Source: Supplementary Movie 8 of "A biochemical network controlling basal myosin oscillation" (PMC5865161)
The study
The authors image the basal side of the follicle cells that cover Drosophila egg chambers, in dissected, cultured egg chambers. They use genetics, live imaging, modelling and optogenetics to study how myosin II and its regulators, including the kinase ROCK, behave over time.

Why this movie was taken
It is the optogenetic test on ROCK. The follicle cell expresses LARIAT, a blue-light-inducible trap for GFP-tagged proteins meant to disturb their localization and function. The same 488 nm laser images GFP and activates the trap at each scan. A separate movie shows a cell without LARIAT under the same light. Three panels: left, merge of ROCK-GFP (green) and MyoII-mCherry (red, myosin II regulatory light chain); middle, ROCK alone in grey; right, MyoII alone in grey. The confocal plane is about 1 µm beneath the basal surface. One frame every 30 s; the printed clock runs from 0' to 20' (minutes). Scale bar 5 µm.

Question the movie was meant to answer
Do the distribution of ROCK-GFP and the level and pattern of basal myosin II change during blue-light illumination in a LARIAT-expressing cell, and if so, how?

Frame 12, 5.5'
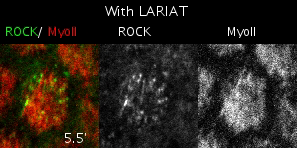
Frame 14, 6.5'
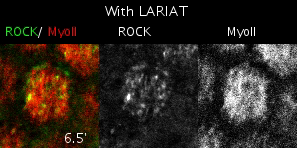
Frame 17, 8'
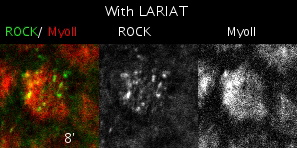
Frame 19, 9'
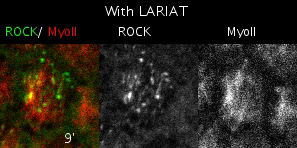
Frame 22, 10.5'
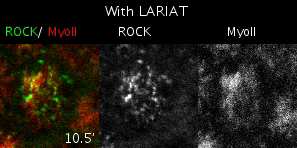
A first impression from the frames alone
ROCK capture grows in steps timed to myosin recovery and is not given back in troughs. Seen: the signal in ROCK foci stays flat for about 5 min, then rises near 5.5', 10.5' and 15.5', each as MyoII begins to return, and stays high when MyoII falls. The upper-right neighbour instead gains ROCK at 6-6.5' and loses it by 7'. Known: LARIAT gathers GFP-tagged proteins under blue light, and native ROCK arrives around each myosin pulse. Inference: the trap may work as a ratchet, keeping part of each native ROCK pulse, so capture is gated by the cell's own rhythm rather than by light dose. Weakness: the plane shifts near 10.5', and only three steps are seen.

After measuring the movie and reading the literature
Light-trapped ROCK grows unevenly, not clearly in steps
In the one fly egg-chamber cell available, the enzyme ROCK collected into light-induced clumps somewhat faster while myosin was returning and was mostly kept afterwards, but only one of the three proposed steps is sharp, so a pulse-driven ratchet is not established.

The decisive tests are missing: there is one ROCK-LARIAT cell, one focal plane, three myosin pulses and no inert GFP control. Cause therefore stays open.

Blue light makes LARIAT gather ROCK-GFP into clumps. The first reader saw clumps growing in three steps, each as myosin began to return, and proposed that the trap ratchets up native ROCK pulses.

Part of this is seen. Focus signal declines for about 4 min, then roughly triples. In 3 of 3 later myosin falls it does not return to baseline, although the first gives back about 28% of its gain. The same measurement sees native ROCK pulses rise and vanish (98% drawdown against 12% here; 45% in the no-LARIAT control). A neighbour gains and loses ROCK around 6'.

Only 1 of 3 steps is sharp. At 5.5' the field jumps by several pixels, and following the cell spreads the rise over 4.5-7'. At 10.5' both channels dim, suggesting a plane shift, and the corrected curve climbs gently. The 15.5' jump exceeds noise; a z change is not excluded. One ramp fits as well as three steps with fewer parameters, but leaves patterned residuals, so growth is uneven rather than smooth.

Timing is suggestive. Growth per frame is about twice as fast while myosin rises, and up to four times allowing ROCK's known 1 min lead. In the 4-16' window no circular shift matches the correlation, but p is 0.11 for 4-20', 0.06-0.14 without the first pulse and 0.31 for 10-20'. Growth is brisk while myosin falls at 12.5-14.5', and the corrected sum stops rising after 15.5' although myosin rises to 17'; the paper's area curve still climbs slowly then. Native ROCK added to the foci could by itself produce a phase bias (inference).

Among other LARIAT cells, Flw shows two one-frame jumps, both with myosin rising, which fits gating or refocusing; MBS grows steadily in a cell that hardly pulses.

The paper plots cluster area and myosin for this cell in Fig. 7g, where uneven growth is visible, but the passages read call it gradual. S2-cell work already shows slow reversal and expression dependence, making retention ordinary. Six searches found no report of pulse-gated capture.

I judge gradual light-driven clustering with native pulses and refocusing on top most likely (about 60%), a ratchet about 22%.

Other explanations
A) Ratchet/gated capture (first reader), about 22%. For: the rate bias; derivative correlation r = 0.45 in the growth window 4-16' with no circular shift as high (about 20 shifts); retention; ROCK leads MyoII by about 1 min in wild type; both Flw jumps come as MyoII rises. Against: p = 0.11 for 4-20', 0.06-0.14 without the first pulse, 0.31 for 10-20'; no sharp 10.5' step; brisk growth at 12.5-14.5'; no gain in the corrected sum after 15.5' although MyoII rises to 17'; about 28% of the first gain is given back.

B) Mainly focus or plane shifts, about 13%. For: field jump at 5-5.5'; both-channel signal loss at 10-10.5'. Against: they cannot explain the sustained threefold rise, and no large lateral shift accompanies 15.5'.

C) Contraction-driven coalescence, about 5%. For: detected foci fall from 22 (15.5') to 14 (18'). Against: much of that fall comes around and after the MyoII peak, not in the rise.

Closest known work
Nearest: PMC5865161 (source; opened): same cell, same curves in Fig. 7g; no phase reading found. PMC6406598 (opened passages): LARIAT in S2 cells; clusters form in under 30 s, grow about 5 min after one pulse, revert slowly (half-life 17.5 min); speed depends on expression and laser power. Same retention and dependence on amount; no oscillating target. PMC5399299 (opened passages): same group's follicle-cell LARIAT; MyoII-GFP clustering is 'gradual' and blocks oscillation; no phase analysis in passages read. PMC12661439 (abstract only): CRY2 oligomerization is concentration dependent. PMC7403717 (abstract only): mechanical ratcheting of apical pulses. Left as new, if real: capture rate following the target's own pulse phase; not found in six searches.

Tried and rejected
Three-step model: same squared error as one ramp, worse BIC (641 against 630); against a cubic it won or lost by ROI (SSE ratio 0.33-1.78). Very low p values in a check not relied on: fixed ROI, few shifts; a check gives 0.00 to 0.31 depending on window. Foci as a fraction of total ROCK: unusable, background patch changes with neighbours. Sharpness ratio: confounded by foci enlarging. First drift routine failed, replaced in a check. No duplicate frames. Supp. Movie 9 decoded, not measured.

